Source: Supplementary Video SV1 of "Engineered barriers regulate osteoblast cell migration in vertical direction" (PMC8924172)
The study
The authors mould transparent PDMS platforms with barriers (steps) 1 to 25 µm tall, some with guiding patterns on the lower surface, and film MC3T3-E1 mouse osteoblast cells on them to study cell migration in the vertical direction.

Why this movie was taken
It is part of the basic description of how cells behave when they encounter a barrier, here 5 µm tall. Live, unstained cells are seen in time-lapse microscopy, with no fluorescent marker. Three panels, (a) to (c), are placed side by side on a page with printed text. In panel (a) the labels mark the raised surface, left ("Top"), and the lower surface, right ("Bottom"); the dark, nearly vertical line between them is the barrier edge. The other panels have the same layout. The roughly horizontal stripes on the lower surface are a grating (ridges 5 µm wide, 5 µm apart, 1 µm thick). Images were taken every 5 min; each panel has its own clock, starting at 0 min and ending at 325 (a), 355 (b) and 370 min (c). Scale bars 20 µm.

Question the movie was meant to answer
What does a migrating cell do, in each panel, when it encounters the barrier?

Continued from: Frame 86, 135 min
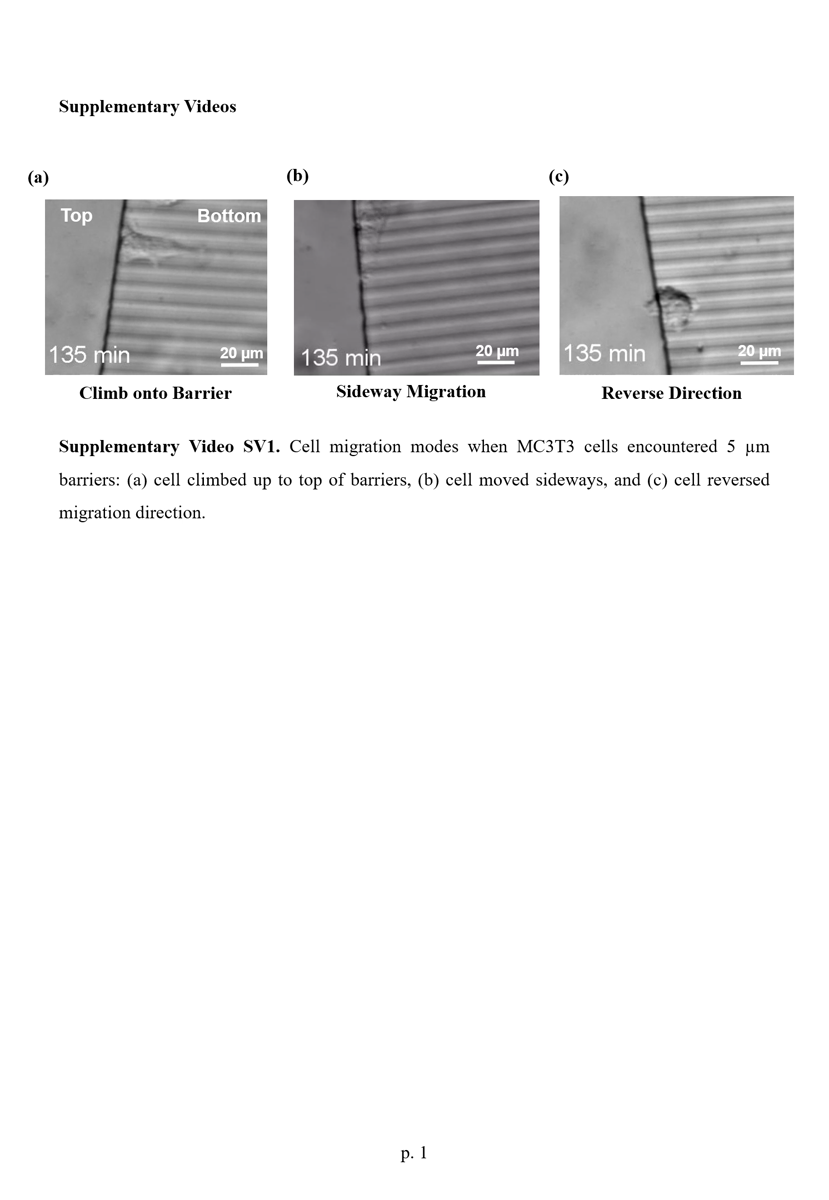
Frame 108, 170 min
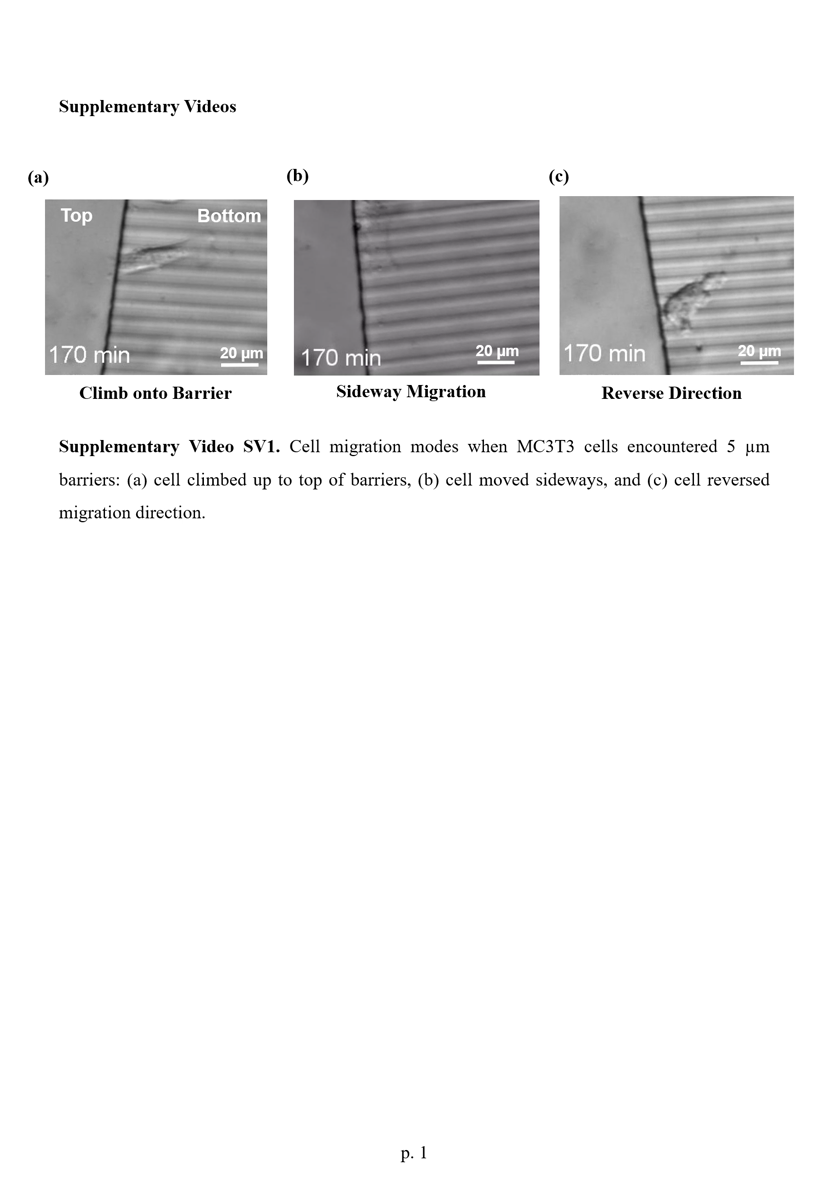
The cell in (c) tries the top of the step and fails to hold it. By 140 min its forked process reaches about 10 µm past the edge. The thick fork has drawn back by 145 min, a thin, streaked fringe still reaches some 6-7 µm past the edge at 150 min, and nothing clear is left by 155 min. By 160 min it is a compact body on the ridges, and by 170 min it stretches to about 45 µm, one end still near the wall and the other pointing obliquely away. Adhesions on top were probably too few or too weak to resist myosin-driven retraction, so a new front may be forming on the far side. This is the first sign of reversal, though the body has not yet left.

The cell in (a) also reaches the top, more discreetly. It spreads thinly against the wall with a concave free edge until 160 min. At 150 min a small, faint patch appears about 7 µm past the edge, opposite the cell; it is still 7-8 µm out at 155-160 min and draws in to 4-5 µm at 165-170 min. It is probably the ruffled margin of a lamella whose connecting part is too thin to show. Meanwhile the body narrows into a spindle along the ridges with its tip at the barrier, so most of the cell is still below.

The cell in (b) remains thin and faint beside the wall at the border of view, with no clear further travel.

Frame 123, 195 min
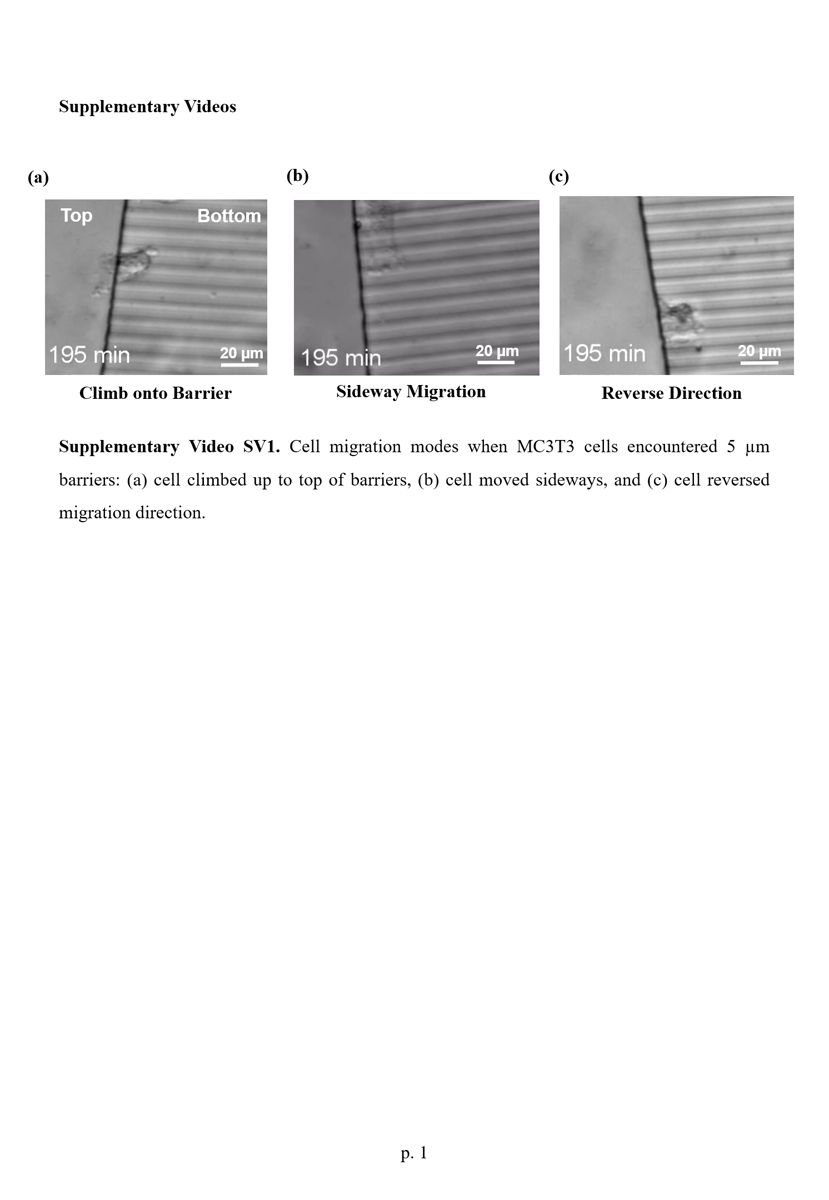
The cell in (a) now commits to the climb by widening its foothold on top before releasing its rear. Its spindle lies along the ridges with the tip at the wall, and at 175 min the front on top is still only a faint trace about 6 µm past the edge. By 180 min this front is larger and farther out. By 185 min it spans about 20 µm along the top, and it is still there at 190 min. By 195 min the tail has shortened by roughly 25 µm, leaving a compact body astride the edge, with about 13 µm extending onto the top. The new adhesions probably held against myosin II contraction, so the rear gave way instead, unlike the failed probe in (c). Much of the body is still below.

The cell in (c) withdraws its outward process by 180 min and gathers at the base of the wall, so my hint of reversal at 170 min was premature.

The cell in (b) becomes more visible beside the wall from 185 min, probably through reshaping or thickening, without clear further sideways travel.

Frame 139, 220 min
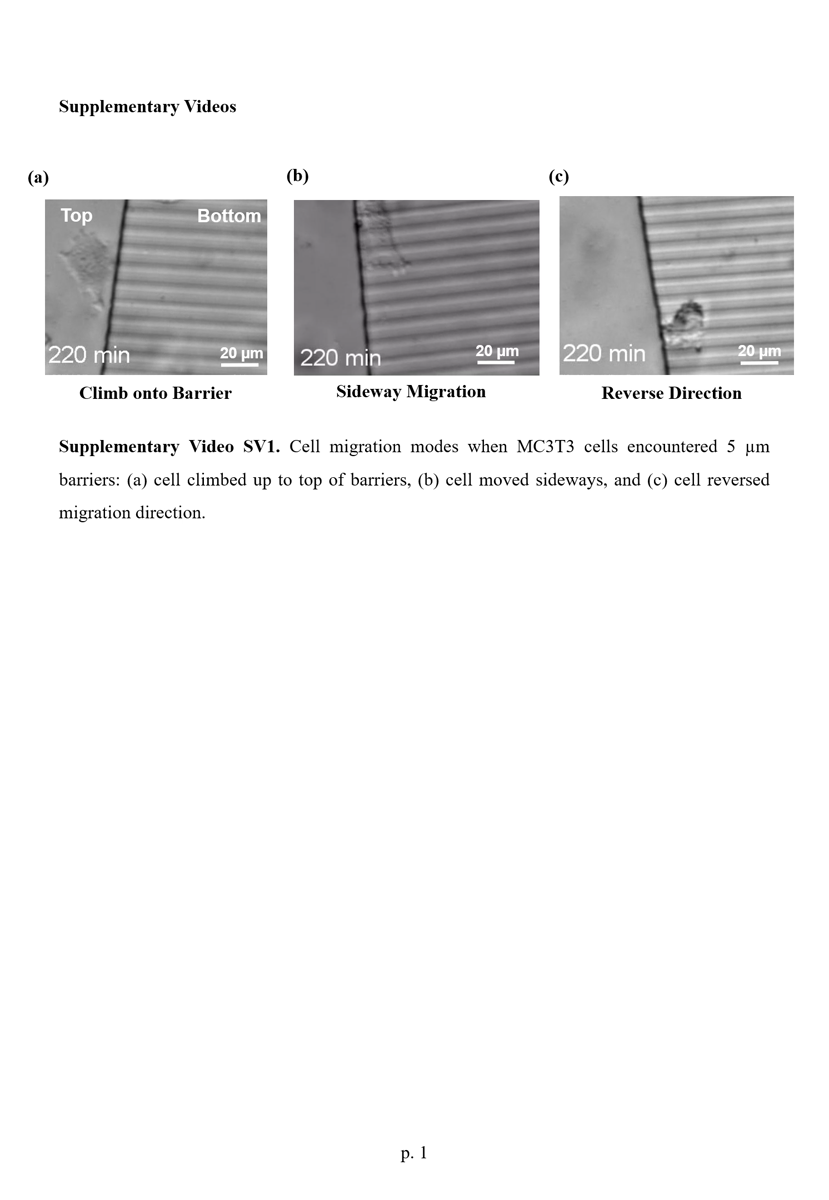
The cell in (a) completes the climb: its trailing part lets go of the ridges and is hauled over the edge, about 65 min after a small front first showed on top and 35 min after that front began to widen. It straddles the step at 200 min, with a rear process still on the ridges, and this shortens through 205 and 210 min. By 215 min almost the whole cell lies on top, and by 220 min it has flattened into a sheet about 40 µm long, roughly parallel to the wall, with a tapered end near the edge. Myosin II probably pulled the body and nucleus against the new anchorage. Respreading then suggests secure adhesion to the flat surface, where no ridges guide it.

The cell in (c) sends an oblique process up to about 205 min, mostly along the wall and outward, then contracts into a compact dome by 220 min. It still touches the wall, so this is not yet a reversal.

The cell in (b) pushes one corner several micrometres outward along a ridge and its free edge curves inward, without clear sideways travel.

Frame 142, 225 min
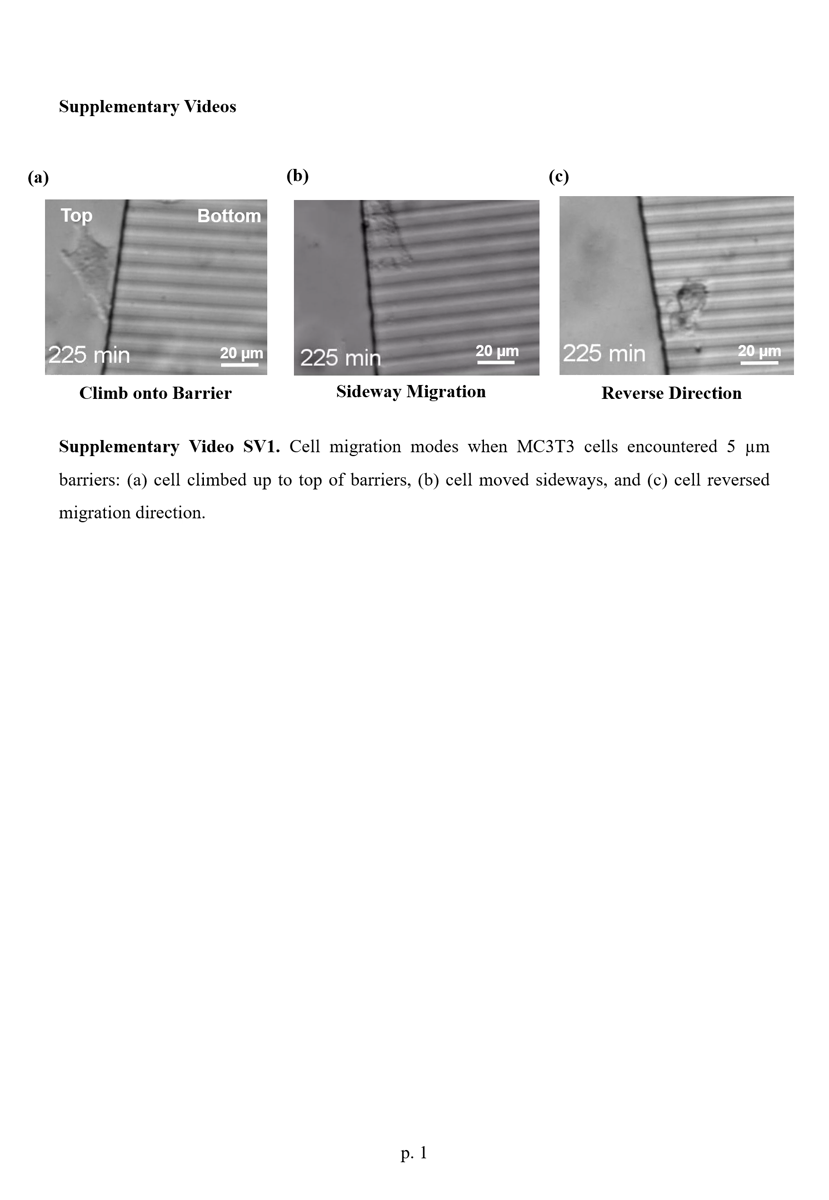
The cell in (c) loosens its contact with the wall and moves along it. Within 5 min its compact body stretches by roughly 10 µm at one end, parallel to the step, while the other end thins and pulls in slightly. The side that touched the barrier now lies a few micrometres off it. Its wall-side adhesions have probably let go while a new protrusion found hold on neighbouring ridges. The cell has parted and returned before, so this is detachment, not yet a lasting reversal.

The cell in (a) stays on top and draws into a sharper shape with inward-curving sides, its narrow tail reaching back to the edge. The tail probably still adheres there while the broad end, farther from the edge, pulls against it. This tension supports firm anchorage on the top.

The cell in (b) straightens its free edge slightly and loses small projections at its outer corner. Its position relative to the wall is otherwise unchanged, because the whole field shifts a few micrometres with it.

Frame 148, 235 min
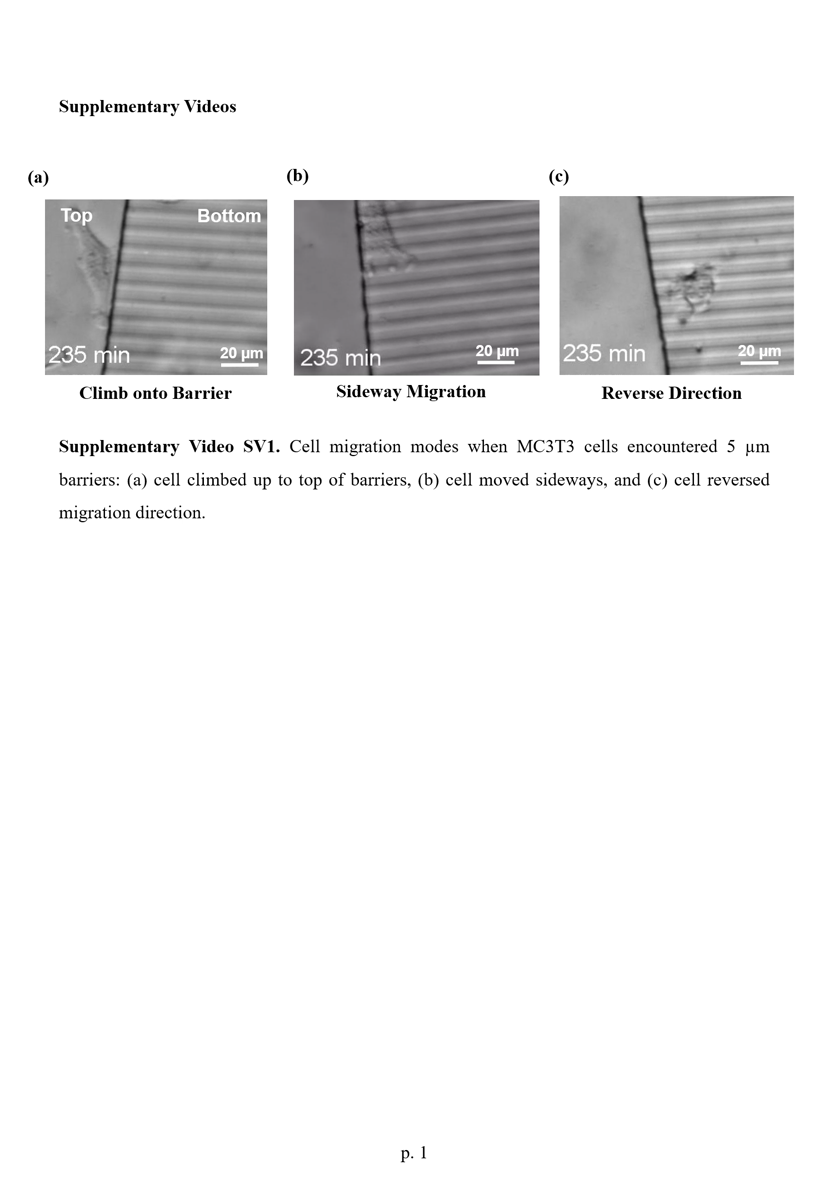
The cell in (c) moves away from the wall, though not yet decisively. At 230 min it broadens along the ridges to about 27 µm, its wall-side process still reaching close to the step. By 235 min that side has drawn back to a gap of roughly 7 µm, and the main body has shifted several micrometres outward and slightly along the wall. Wall-side adhesions probably yield to myosin II contraction while others on the ridges hold. This strengthens the case for reversal, but no dominant outward front has formed.

The cell in (a) stays on top and narrows into a spindle of roughly 55 µm, nearly parallel to the edge. Its corner farthest from the edge retracts by about 9 µm, so the firm anchorage I inferred there was temporary; the cell keeps the top surface by exchanging adhesions.

The cell in (b) extends its outer corner about 4 µm and its free edge curves further inward, without clear sideways travel.

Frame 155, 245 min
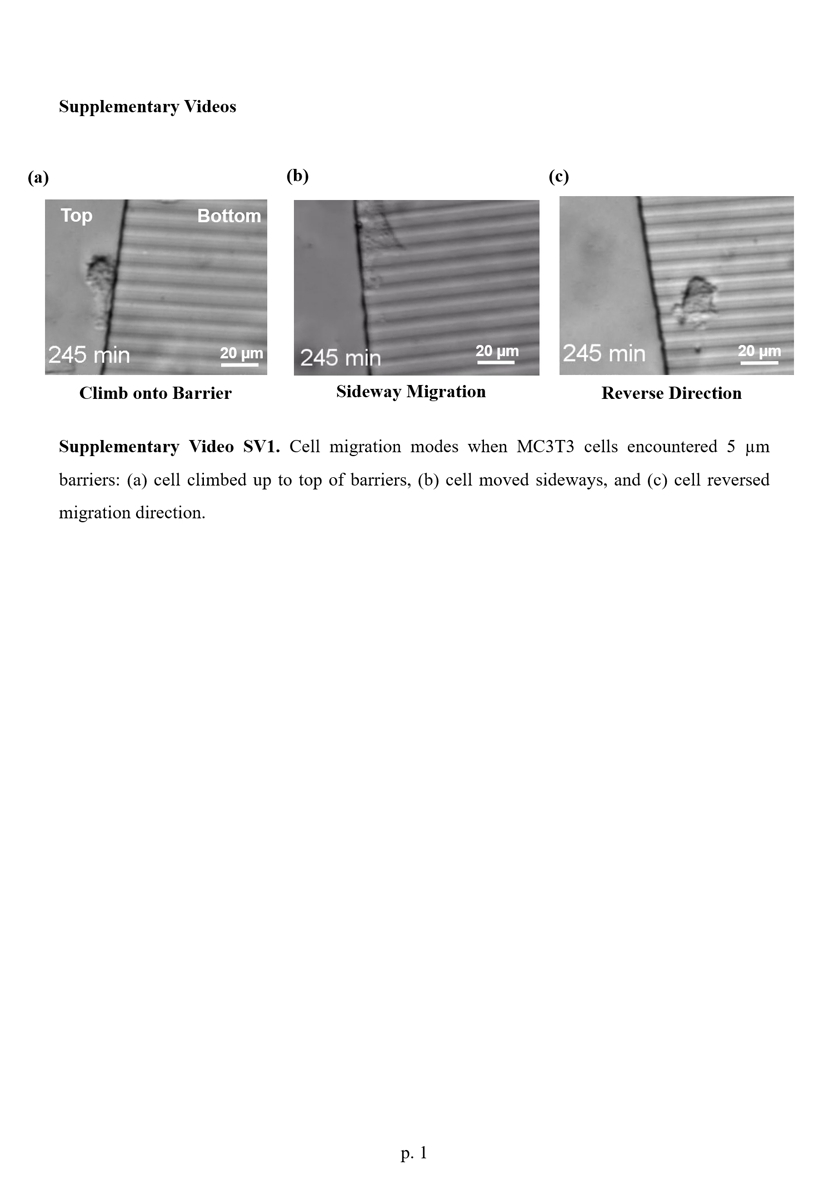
The cell in (a) gives up most of its spread on the top and recoils toward the edge, without falling back onto the ridges. It keeps its long spindle shape at 240 min. By 245 min it is a thick, refractile body about 15 µm across with a narrow tail along the edge, some 35 µm in all. The far end has pulled in by about 20 µm within 5 min, so its adhesions probably failed under myosin II tension while those near the edge held. Reaching the top therefore did not fix its direction.

The cell in (c) rounds into a dome at 240 min, then forms a thick body with a ragged, thinner skirt. Its body stays roughly 10 µm off the wall, but some processes still point that way, so reversal remains undecided.

The cell in (b) narrows its outer corner into a thin, taut spike that pulls in several micrometres, while a faint process seems to extend along the base of the wall. It is probably shifting its anchorage from the ridges to the wall, without clear net travel.

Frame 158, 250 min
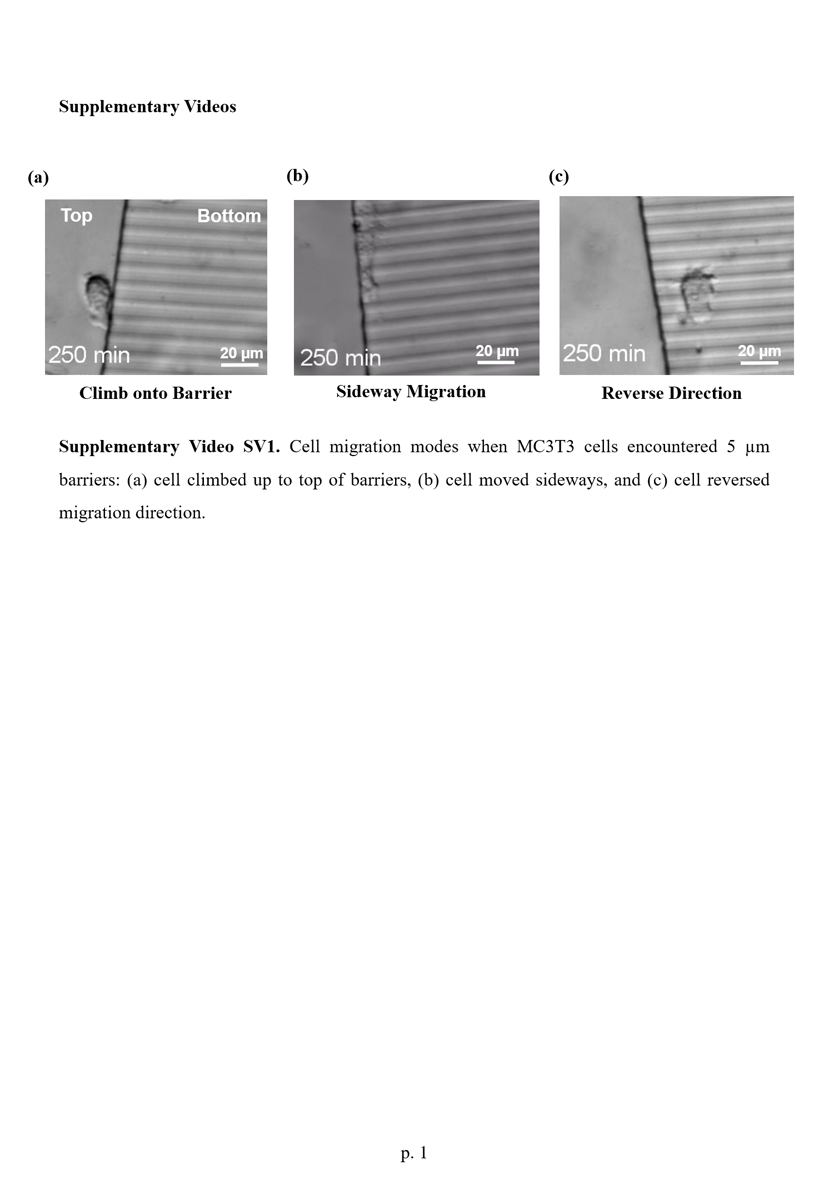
The cell in (b) swaps its hold on the ridges for one along the wall. Its taut outer corner, about 20 µm out at 245 min, has gone by 250 min, leaving a strip roughly 10 µm wide pressed against the step. Meanwhile its leading process along the base becomes distinct and reaches several micrometres farther. The ridge adhesions probably failed under myosin II tension while newer wall-side ones held. This supports the anchorage shift I guessed at 245 min and repolarises the cell along the barrier, back into view and opposite to its earlier displacement.

The cell in (a) remains on top and shortens from about 38 to 28 µm. Its rounded end moves roughly 9 µm toward the tail tip, which stays put, so the tail is probably the surviving anchor.

The cell in (c) thins and appears to withdraw its wall-side processes by a few micrometres, consistent with weakening contact toward the wall, but its body barely travels, so reversal is still not established.

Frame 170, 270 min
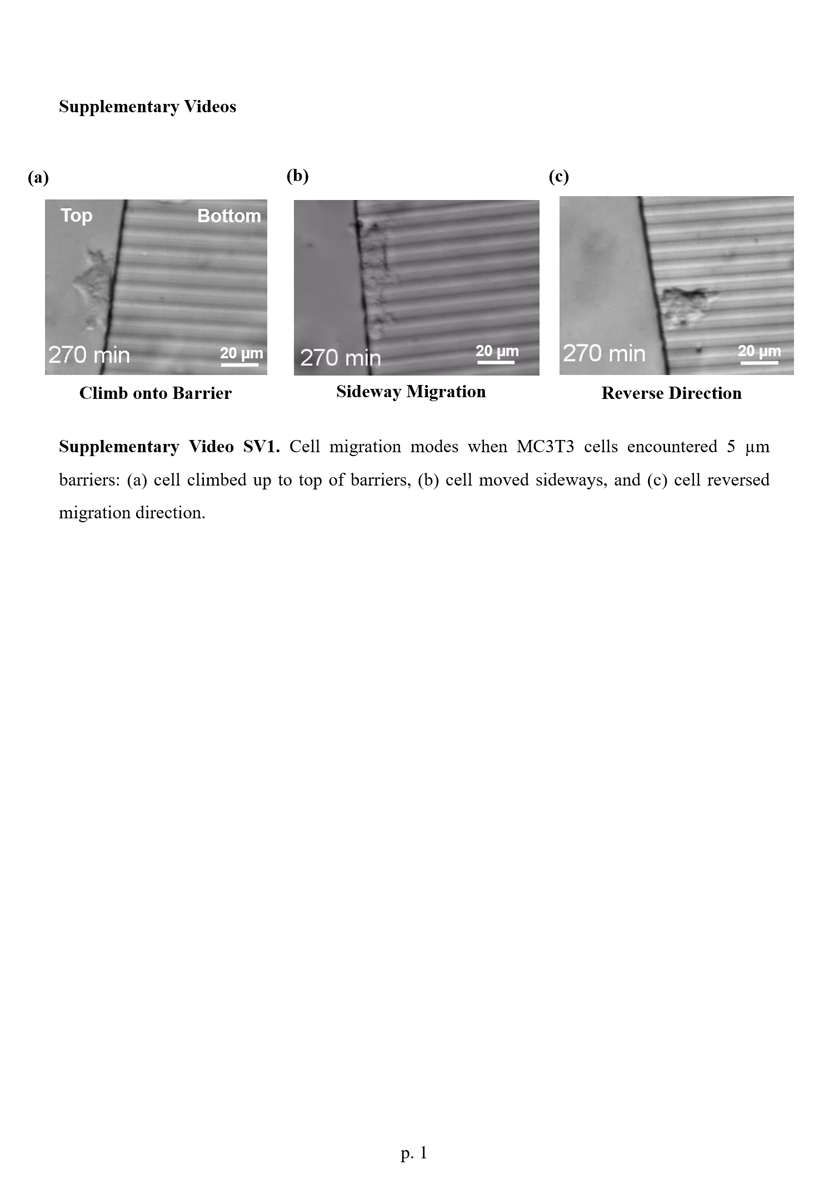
The cell in (b) now migrates along the wall, exploiting the hold it switched to at 250 min. Its leading process creeps along the base at nearly every step, gaining roughly 20 µm by 270 min, and the strip behind it broadens to about 15 µm while more of the cell comes into view. New adhesions along the barrier probably let the body follow the front. A small projection past the edge near its trailing end may be a probe of the top, but no climb follows.

The cell in (c) returns to the wall, so the outward trend I read at 225-250 min was not lasting reversal. It rounds by 255 min, sends a narrow process obliquely to the barrier by 265 min, and by 270 min its body has contracted towards that end and lies close to the step, again without crossing.

The cell in (a) stays compact at the edge until 260 min, then flattens into a thin, pointed sheet about 45 µm long, still on top, probably rebuilding its adhesions there.

